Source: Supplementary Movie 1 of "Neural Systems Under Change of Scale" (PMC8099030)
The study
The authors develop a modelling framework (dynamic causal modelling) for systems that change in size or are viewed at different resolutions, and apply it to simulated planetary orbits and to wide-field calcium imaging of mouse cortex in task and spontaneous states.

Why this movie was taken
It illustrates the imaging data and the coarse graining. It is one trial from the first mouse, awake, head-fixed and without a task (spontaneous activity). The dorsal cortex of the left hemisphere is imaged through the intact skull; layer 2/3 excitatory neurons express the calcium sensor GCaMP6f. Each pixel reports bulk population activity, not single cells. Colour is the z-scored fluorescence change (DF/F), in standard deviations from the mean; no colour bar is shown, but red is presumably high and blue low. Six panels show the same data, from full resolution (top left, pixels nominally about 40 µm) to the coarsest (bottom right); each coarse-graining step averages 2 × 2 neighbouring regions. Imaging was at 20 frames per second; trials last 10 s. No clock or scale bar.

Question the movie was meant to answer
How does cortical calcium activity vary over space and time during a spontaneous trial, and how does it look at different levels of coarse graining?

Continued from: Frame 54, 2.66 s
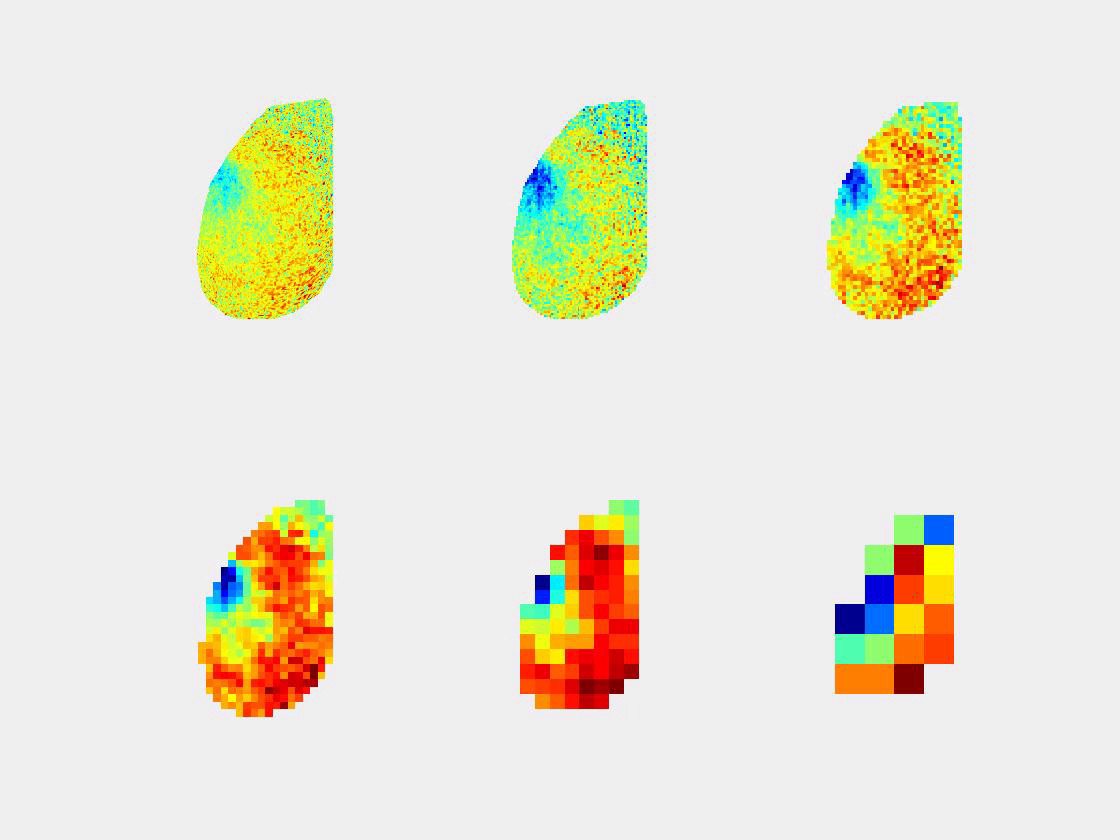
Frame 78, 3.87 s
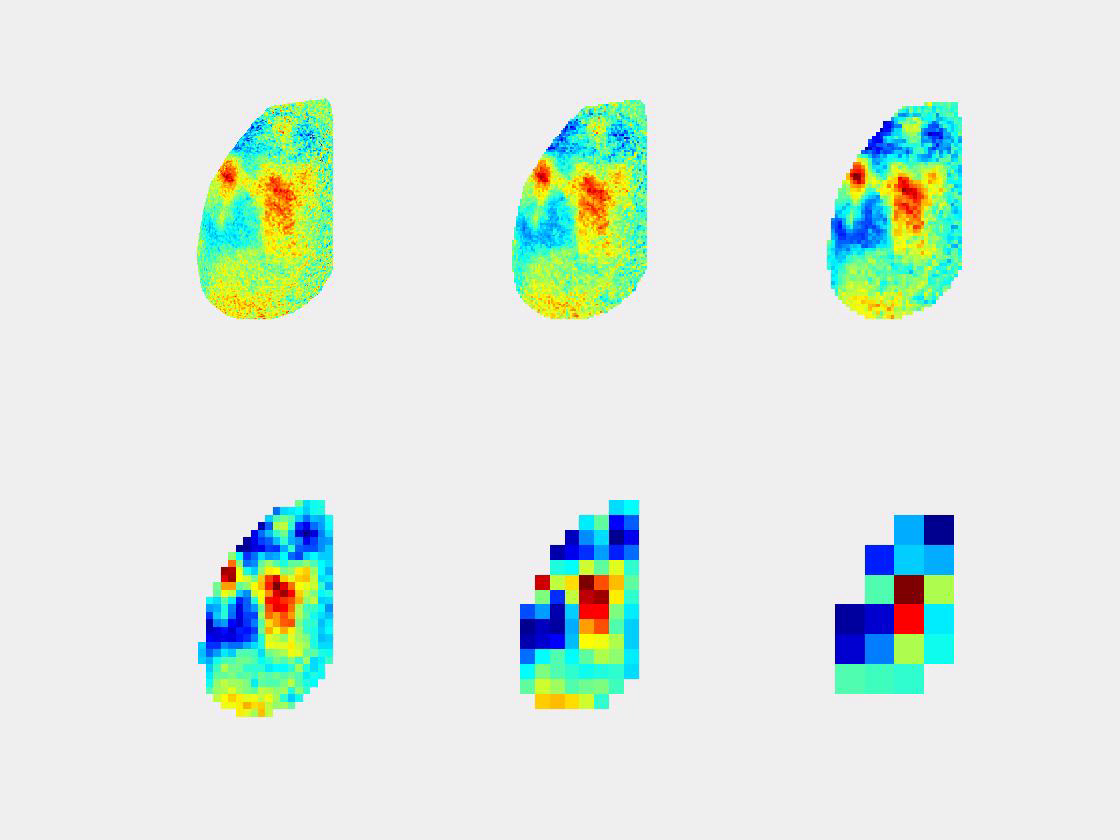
Probable somatosensory cortex is active through most of this interval while frontal motor cortex stays lower, except in two brief interruptions. At 2.71 s frontal cortex is high beside a lateral low; by 2.76 s this has flipped, and by 2.81 s the map again resembles that at 2.51 s, so the reversal interrupted the pattern without ending it. Lateral and central activity continues to 3.12 s. Contrast then nearly vanishes at 3.17 s, medial frontal cortex leads at 3.22 s, and central-lateral activity, perhaps whisker cortex, is back at 3.27 s. Half a second separates these interruptions; a brief movement with frontal drive is possible, but changes this fast could also be motion or filtering.

By 3.42 s a compact anterolateral focus, probably orofacial, dominates and persists through 3.67 s with strong regional contrast. At 3.72 s a front-to-back elongated central-medial area, perhaps limb somatosensory and adjoining motor cortex, takes over and lasts to 3.87 s, with the focus reduced and the probable whisker territory between them low. Such sharp neighbouring contrasts suggest selective thalamic drive to different body maps, perhaps from face then limb movement, with inhibition or adaptation between; blood signals could deepen the low.

The orofacial focus survives averaging into 16 × 16 blocks. The coarsest panel lacks it because its marginal block is left out.

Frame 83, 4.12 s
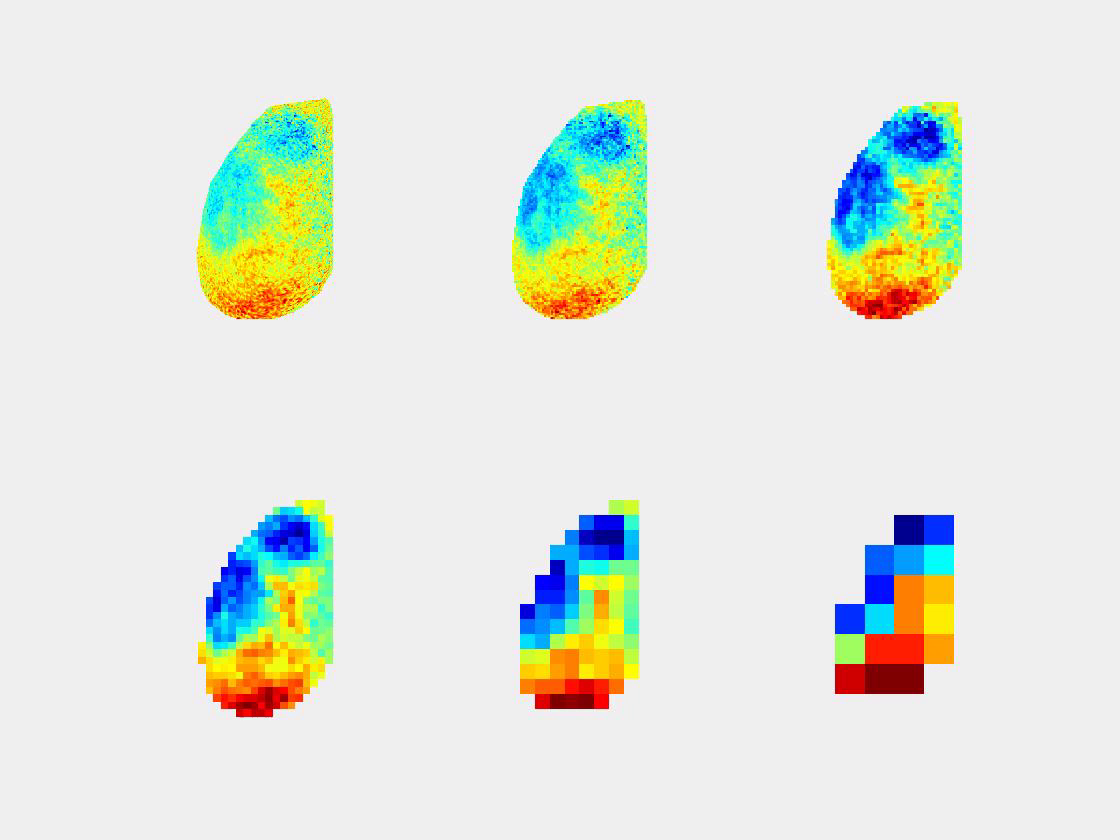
Activity now shifts to posterior cortex, probably visual areas, while sensorimotor cortex falls below it: the clearest and most sustained posterior event so far. A weak posterior high strengthens from 3.92 s, dominates by 4.02 s and persists, spreading forward toward central-medial cortex by 4.12 s. Its steady growth, visible even at full resolution, fits recurrent or thalamic drive to visual cortex, perhaps with a change in arousal or the end of a movement; blood signals near the posterior sinus remain possible.

The central-medial sensorimotor area shrinks within 50 ms, faster than GCaMP6f usually decays, so rescaling probably exaggerates its loss; it partly returns by 4.07 s. The orofacial focus gives way at 3.97 s to a thin high rim along the frontal margin, more suggestive of motion than of one cortical area. The probable whisker-cortex low then extends into the former orofacial site, and a separate medial frontal low deepens, consistent with inhibition or withdrawn drive.

The coarsest panel preserves this reversed front-to-back gradient, showing that it spans millimetres.

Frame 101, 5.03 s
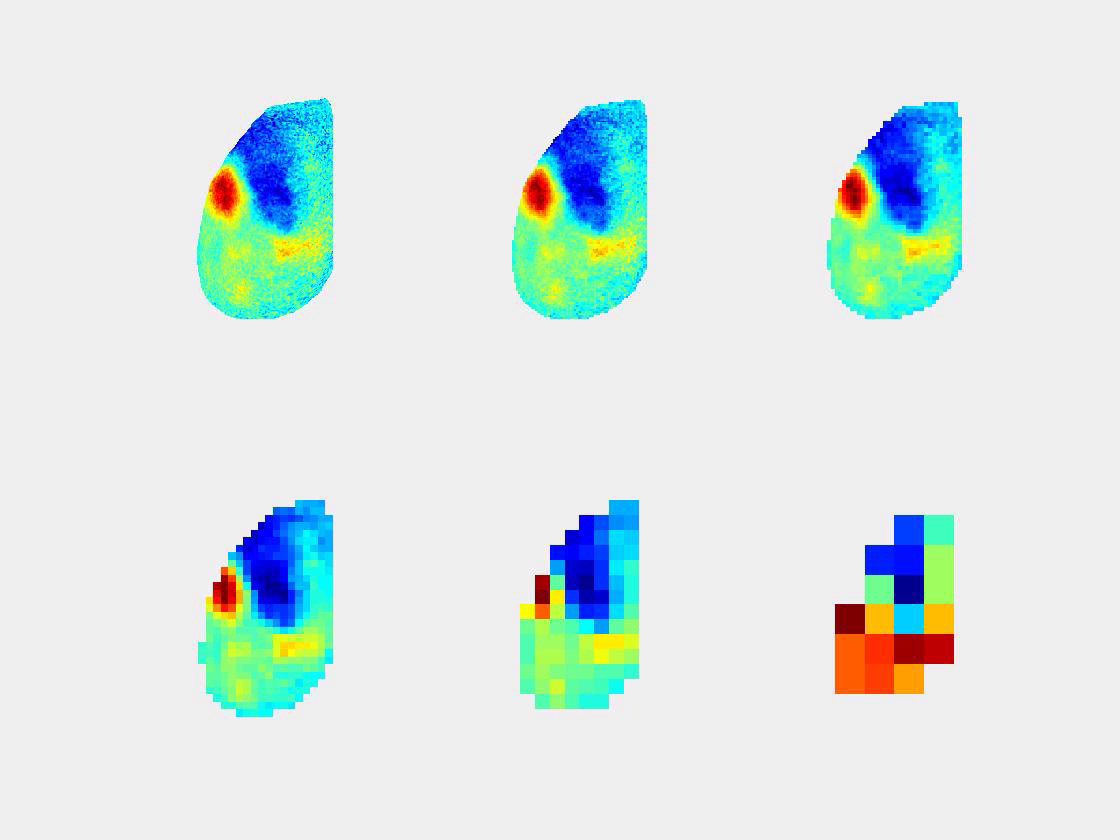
Activity passes from posterior cortex, probably visual, to a compact lateral site, probably orofacial or whisker somatosensory cortex. The posterior high lasts through 4.82 s, some 0.85 s in all, ending posterolaterally. That is longer than one GCaMP6f transient and so suggests sustained firing, though slow blood signals could add to it. A weak lateral site appears at 4.47 s and fades by 4.72 s; the same place returns at 4.82 s, dominates by 4.87 s and peaks around 5.00 s, when regional contrast reaches about 24 times the pixel noise, the strongest so far. Thalamic drive from a face or whisker movement, amplified by local recurrent excitation, could explain this.

The neighbouring low settles in central cortex by 4.42 s and persists, spreading through frontal motor cortex by 5.03 s. Because it precedes the strong focus, lateral inhibition from that focus cannot have started it, though it might deepen it. The frontal rim returns from about 4.22 to 4.37 s and then fades, still suggesting motion.

A modest posteromedial band, perhaps retrosplenial or parietal, also emerges by 5.03 s. The focus remains the peak in 16 × 16 blocks; the coarsest panel omits its marginal centre and keeps only its rear, so posterior cortex there looks comparably active.

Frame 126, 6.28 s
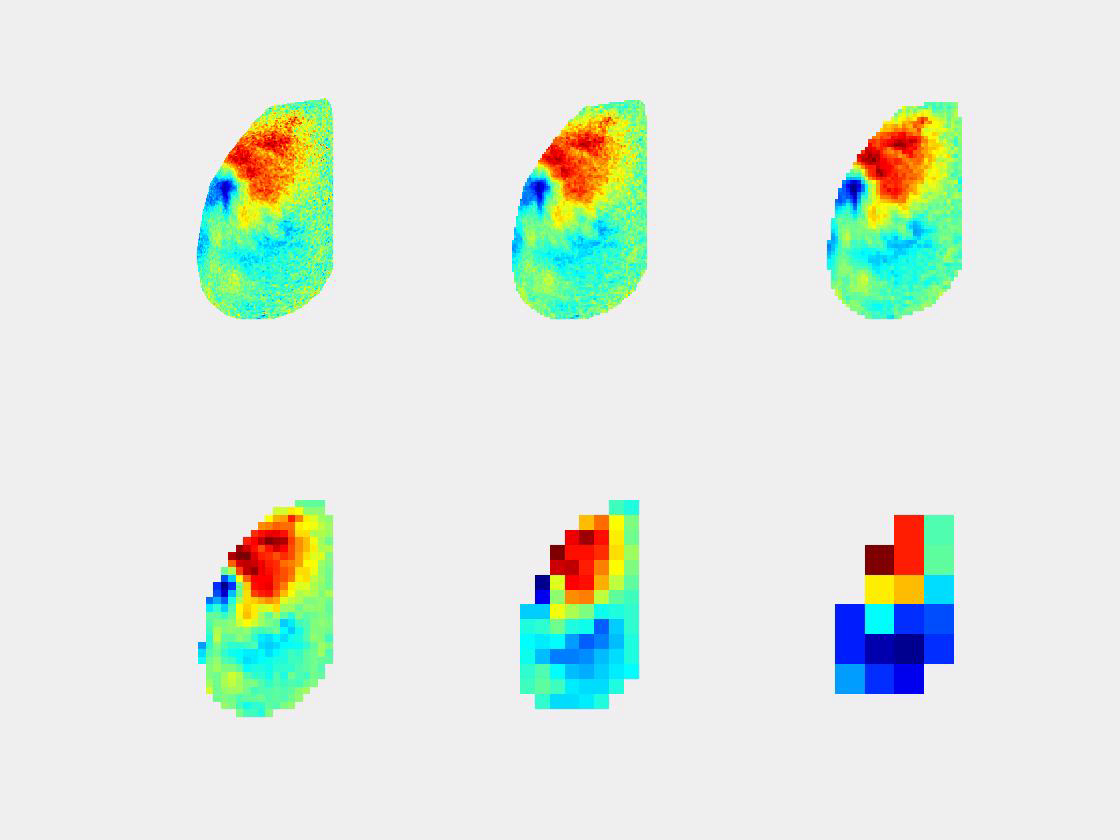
Activity passes from the lateral focus, probably orofacial or whisker somatosensory cortex, to frontal cortex, probably motor, which then stays dominant for more than 0.8 s, the longest frontal event so far. At 5.13 s the posteromedial band rivals the focus and extends forward near the midline, while the central-frontal low weakens by 5.23 s. From 5.28 s activity spreads out of the focus into lateral frontal cortex and forms a ring around the fading central low. By 5.43 s two frontal foci, lateral and medial, are active; they merge by 5.63 s, so the peak has moved roughly 1.5-2 mm anteromedially in 0.4 s, and contrast is greatest near 5.7 s. This continuous shift fits spread through sensory-to-motor axons and thalamocortical loops, perhaps around a movement, although staggered drive to neighbouring areas could look the same.

The lateral margin becomes low by 5.43 s, and by 6.28 s the deepest low is confined to the former focus. Adaptation, inhibition or lost drive could contribute, but its persistence also fits delayed blood absorption. The transient low around much of the hemisphere's edge suggests motion or another optical effect.

Averaging preserves the frontal high and, down to 16 × 16 blocks, the compact low; the coarsest panel leaves that marginal low out, exaggerating the mild posterior decrease.

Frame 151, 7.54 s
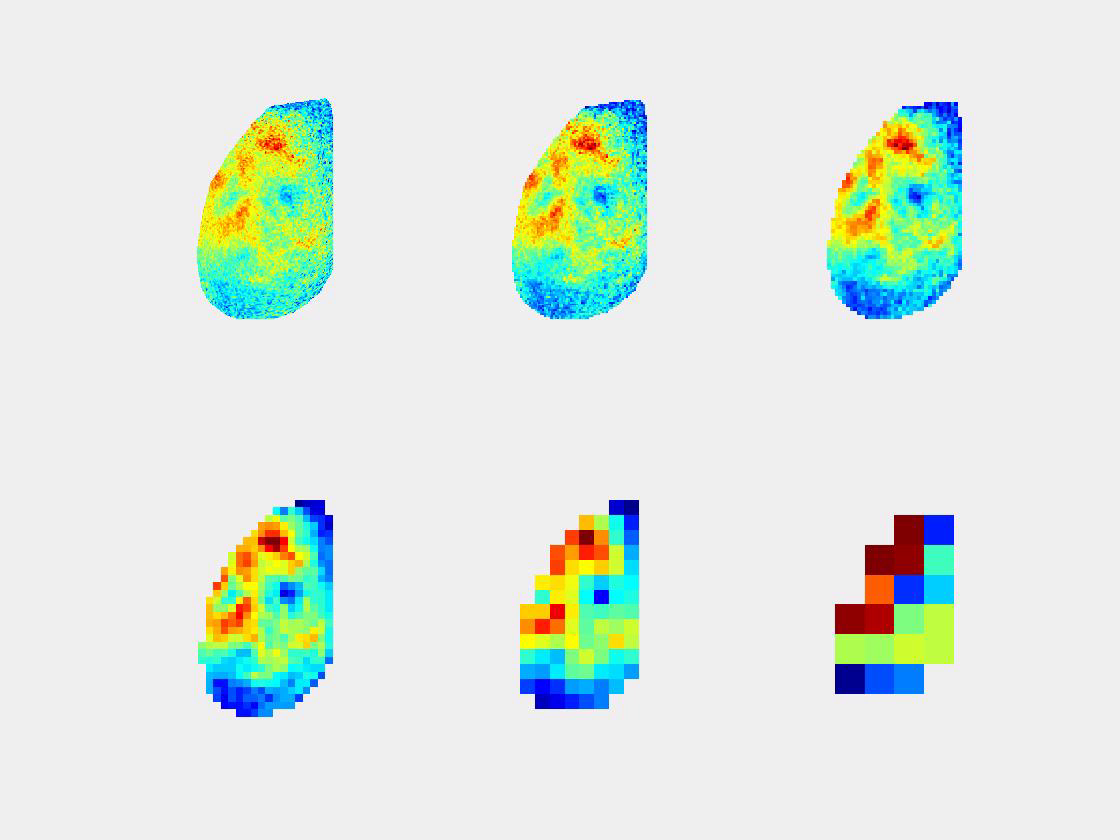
Frontal cortex, probably motor, gradually releases its dominance to a distributed sensorimotor pattern. The broad frontal event holds through about 6.88 s, nearly 1.5 s since its foci appeared, then retreats by 6.93 s to an anterior focus beside a smaller central one. The central site, perhaps limb somatosensory cortex, strengthens by 7.04 s. Frontal cortex recovers at 7.34-7.44 s, when frontal and lateral-central activity borders the old lateral low, and by 7.54 s lateral sites, probably face or whisker cortex, are active around its faint remnant. Motor-sensory axons or shared thalamic drive could recruit these sites, perhaps around a movement.

That low has lasted about 2 s, shallowing from about 6.8 s, and outlives the broad frontal event, favouring slow blood absorption or prolonged lost drive over brief inhibition. A new compact low appears medial to the earlier central focus. The posteromedial high around 7.14 s, with strong pixel noise, may partly be rescaling.

Posterior cortex, probably visual, is lowest at its rear. The coarsest panel merges the foci into a frontal-lateral strip but retains the central low.

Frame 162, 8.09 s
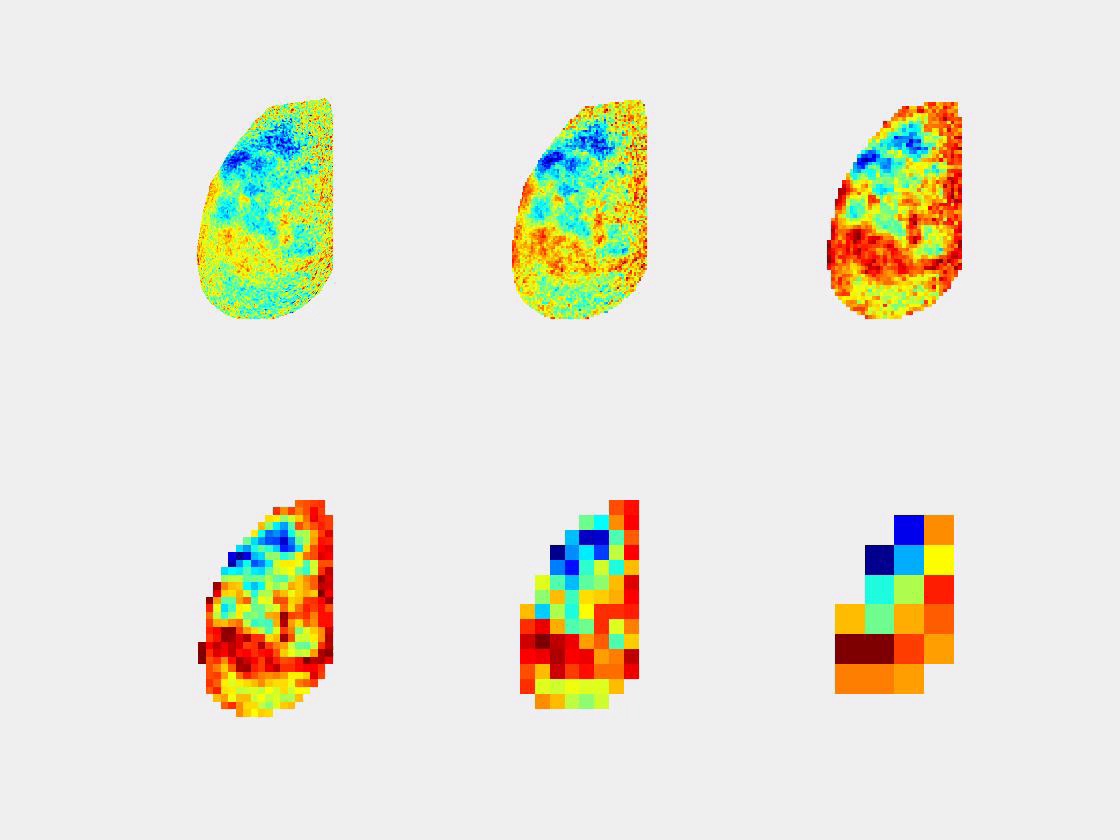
Activity runs backward along the lateral cortex while frontal cortex, probably motor, swings from high to low, reversing the front-to-back balance. At 7.59-7.64 s a compact anterolateral focus, probably orofacial, dominates. Sites behind it then peak in order along the lateral margin, at about 7.74 and 7.79 s, and posterolateral cortex, perhaps posterior somatosensory with auditory or visual association areas, at 7.84 s, where activity spreads medially. The peak covers about 5 mm in 0.2 s, roughly 25 mm/s, and weakens to about a third on the way. This order fits a travelling wave through horizontal axons, but staggered thalamic drive, perhaps from face movement, could look the same.

The earlier compact central low widens and shifts forward into recently active frontal cortex, consistent with adaptation, inhibition or lost drive, though blood signals could deepen it. At 7.99 s lateral-central foci briefly stand out; by 8.09 s the posterolateral band again dominates, reaching toward the midline. The noisy high along the midline may be mostly rescaling or vessel signal.

The coarsest panel leaves out the block with the initial orofacial focus, which is still the peak one step finer, but keeps the frontal-low, posterolateral-high gradient.

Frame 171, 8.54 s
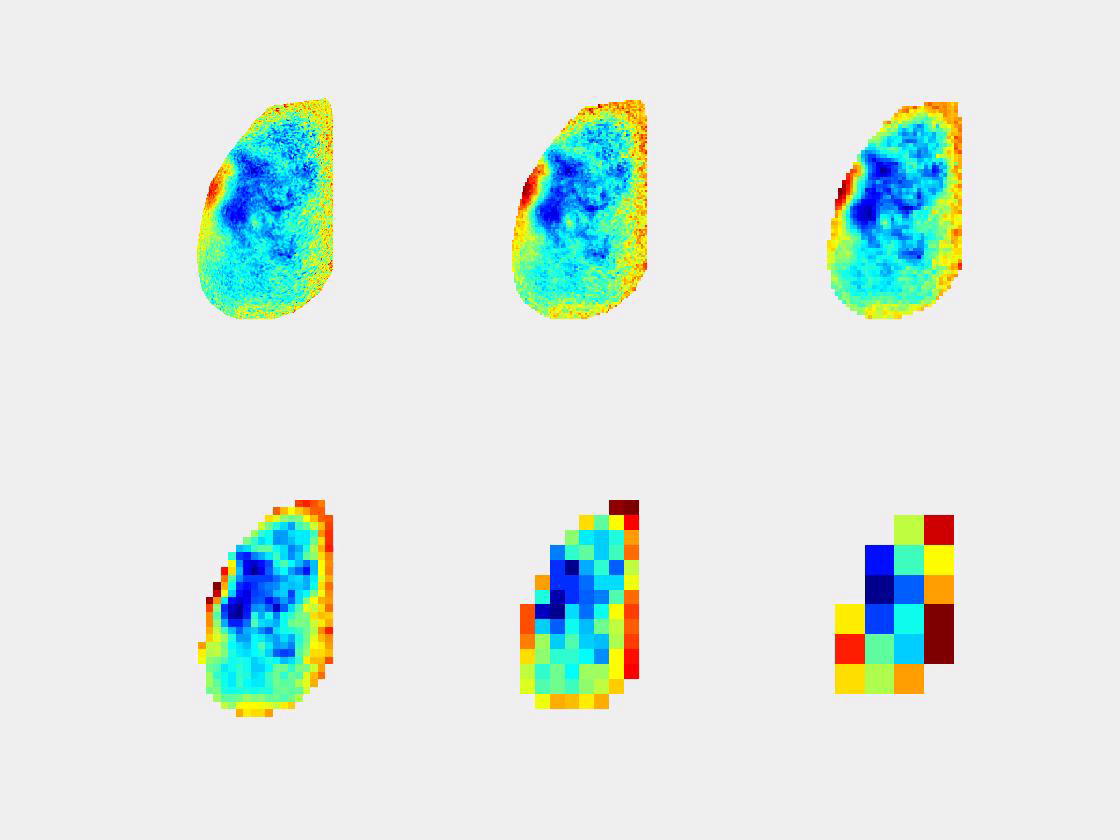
Most of the sensorimotor sheet becomes low while one small anterolateral site, probably orofacial cortex, becomes strongly active beside it. First the posterolateral band fades and central-medial cortex, perhaps limb somatosensory or parietal, leads weakly at 8.14-8.24 s. By 8.29 s the marginal focus stands out and then stays high to 8.54 s, dipping only modestly around 8.40 s before its peak; its apparent fading at 8.44 s is partly the rising midline stretching the colour scale. Thalamic drive from a face movement could ignite and sustain it, though a narrow focus on the edge could also be partly motion.

The frontal low, probably in motor cortex, extends backward into lateral-central cortex by 8.44 s, and by 8.54 s is deepest right beside the focus, while the frontal pole recovers. The low predates the focus, so lateral inhibition could only deepen or redirect it; adaptation, lost drive or blood absorption could sustain it.

The high rim along the midline and posterior edge suggests vessel signal or motion more than retrosplenial firing, although in the coarsest panel, which omits the outermost rim, medial cortex is still highest, so the signal reaches inward. The same panel leaves out the marginal focus, so its map favours a doubtful signal over a compact, possibly neural one.

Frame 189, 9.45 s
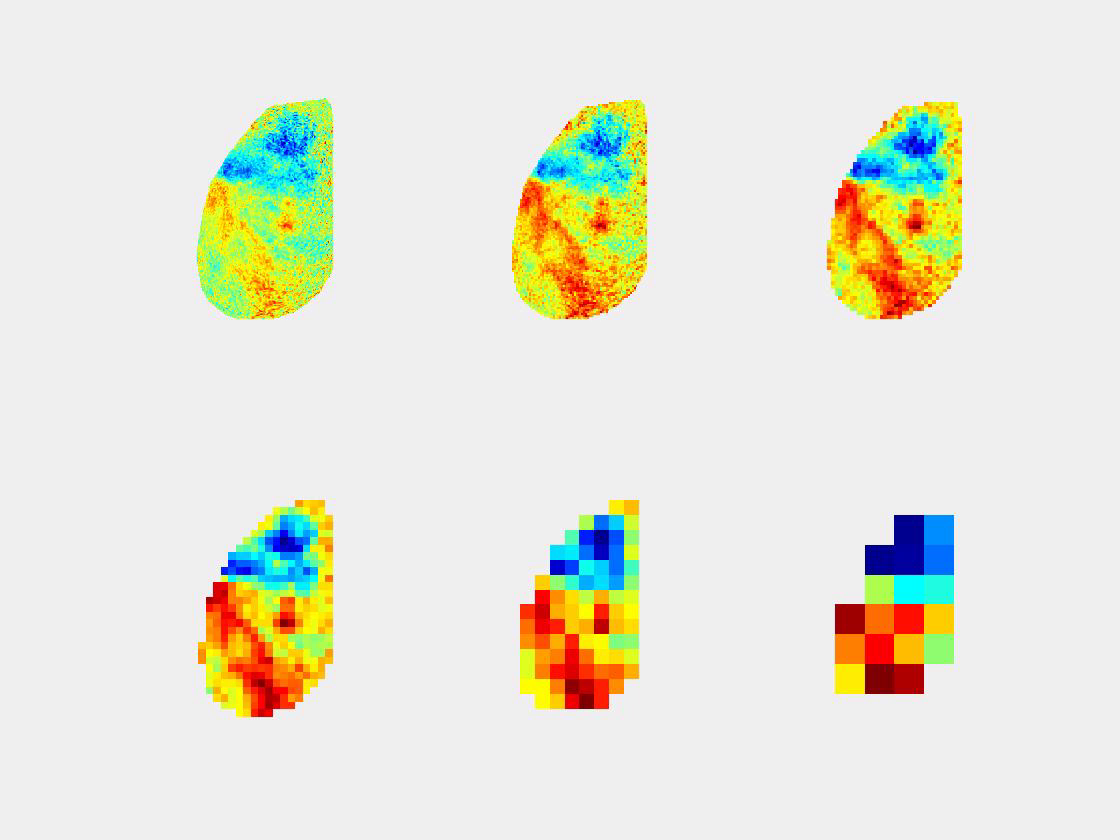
Frontal cortex, probably motor, stays suppressed for most of a second while activity behind it becomes organised, ending with a sharp front-to-back split. The anterolateral focus fades by 8.74 s as the frontal low reaches its deepest and the whole posterior half looks high; so uniform a high probably reflects frontal suppression stretching the scale more than firing across visual cortex. The low then separates into a medial frontal patch, which persists, and a lateral one, probably in whisker or face cortex, which moves backward, shrinks and vanishes by 9.30 s. This unequal recovery suggests locally set adaptation, inhibition or lost drive, although slow blood absorption could prolong the frontal low.

A posteromedial area, perhaps retrosplenial or parietal, leads at 9.05-9.20 s. A compact lateral focus, probably orofacial, then ignites at the site of the earlier one, from 9.35 s to its peak at 9.40 s. By 9.45 s it has given way to an oblique band linking lateral somatosensory with probable visual cortex, beside a small central-medial focus. Corticocortical axons or shared arousal could coordinate these sites, but so narrow a band could also follow a vessel. The coarsest panel keeps the split and slightly raises the block holding the central-medial focus, but loses the band's narrow course.

